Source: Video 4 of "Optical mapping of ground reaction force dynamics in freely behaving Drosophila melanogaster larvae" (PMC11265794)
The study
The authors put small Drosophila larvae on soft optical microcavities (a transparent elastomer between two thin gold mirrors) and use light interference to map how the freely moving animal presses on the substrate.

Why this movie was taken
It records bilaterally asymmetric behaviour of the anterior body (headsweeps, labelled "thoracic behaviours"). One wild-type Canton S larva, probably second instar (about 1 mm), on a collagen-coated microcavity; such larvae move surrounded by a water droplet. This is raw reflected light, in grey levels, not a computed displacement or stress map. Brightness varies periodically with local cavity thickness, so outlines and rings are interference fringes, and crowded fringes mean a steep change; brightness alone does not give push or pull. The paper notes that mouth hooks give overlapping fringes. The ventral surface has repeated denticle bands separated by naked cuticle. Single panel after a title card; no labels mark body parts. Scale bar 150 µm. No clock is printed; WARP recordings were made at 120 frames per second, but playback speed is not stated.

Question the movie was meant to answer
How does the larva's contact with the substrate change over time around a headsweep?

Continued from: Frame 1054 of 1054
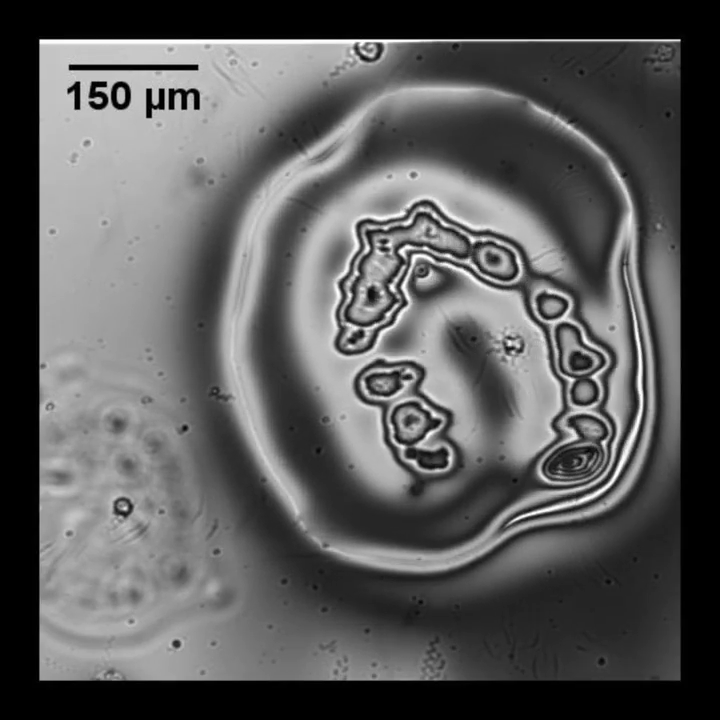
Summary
The larva moves by contracting segmental muscles around pressurised body fluid, while denticle bands and mouthparts probably supply grip. It is filmed once in real time (about frames 124–271) and again at 25% speed (frames 334–1054, with two frozen, annotated views); no clock is printed, so times are frame numbers. It starts with its rear body curved and its head out of view (frame 124). It pulls its tail in behind the trunk, and a contact break runs headward as a forward crawling wave, with wide pads set down behind it (frames 163 and 499). It then rests on separate, rounded, ringed pads (frame 196). Just before the sweep, contact spreads tailward and the pads blend into one broad sheet (about frames 217–235). The front then bends sharply (frames 239–250), probably through stronger contraction on the inner side. The larva folds into a hairpin, and its head plants, withdraws and plants again (frames 255–271). It ends with an oval of tightly nested fringes at the head, probably planted mouth hooks, beside a tail whose contact has shrunk.

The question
Largely, for one sweep. Contact passes through distinct states: separate ringed pads at rest, then a broad, nearly ring-free trunk contact immediately before the swing, then a shift of contact to the front. Dark inner fringes along the trunk fall from about half of the area to about a tenth in the second state, which fits bracing the rear before freeing the head. During the swing, inner fringes return, outer contacts at the bend disappear, and the trunk behind the bend fans out and then narrows as the head thrusts and withdraws. Finally the thorax rests on a chain of small pads and the head's contact appears abruptly. The rear anchor is imperfect: from the brace to the end, pads on either side of the gap shift about 30–60 µm and the tail's contact recedes by about 35 µm. The movie does not show whether regions push or pull, how large the forces are, or how the sweep ends, and it follows one animal.

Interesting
A contact gap a few segments ahead of the tail appears after the crawling wave, closes during the pre-sweep brace, reopens as the head swings and lasts through the hairpin. It may be a cuticle fold or lifted segment separating a mobile trunk from a rear anchor. The sequence is clear, its role a guess. Stress maps with muscle calcium imaging could test whether the tail segments bear load independently.

The head's contact appears, fades while sliding back, and reappears abruptly during one reach (frames 255–271). The larva may be tapping the gel to sample it, or searching for grip. I am fairly sure contact is intermittent, unsure why. Silencing head touch or taste neurons, or varying gel stiffness, could separate these.

The trunk blends its contacts just before the front swings. This may be a preparatory brace, or simply the mechanical result of body pressure rising as the sweep begins. The order is clear in this one sweep, causation unknown. Recording many sweeps of different size, and silencing abdominal motor neurons, would test whether sweeps fail or slip without it.

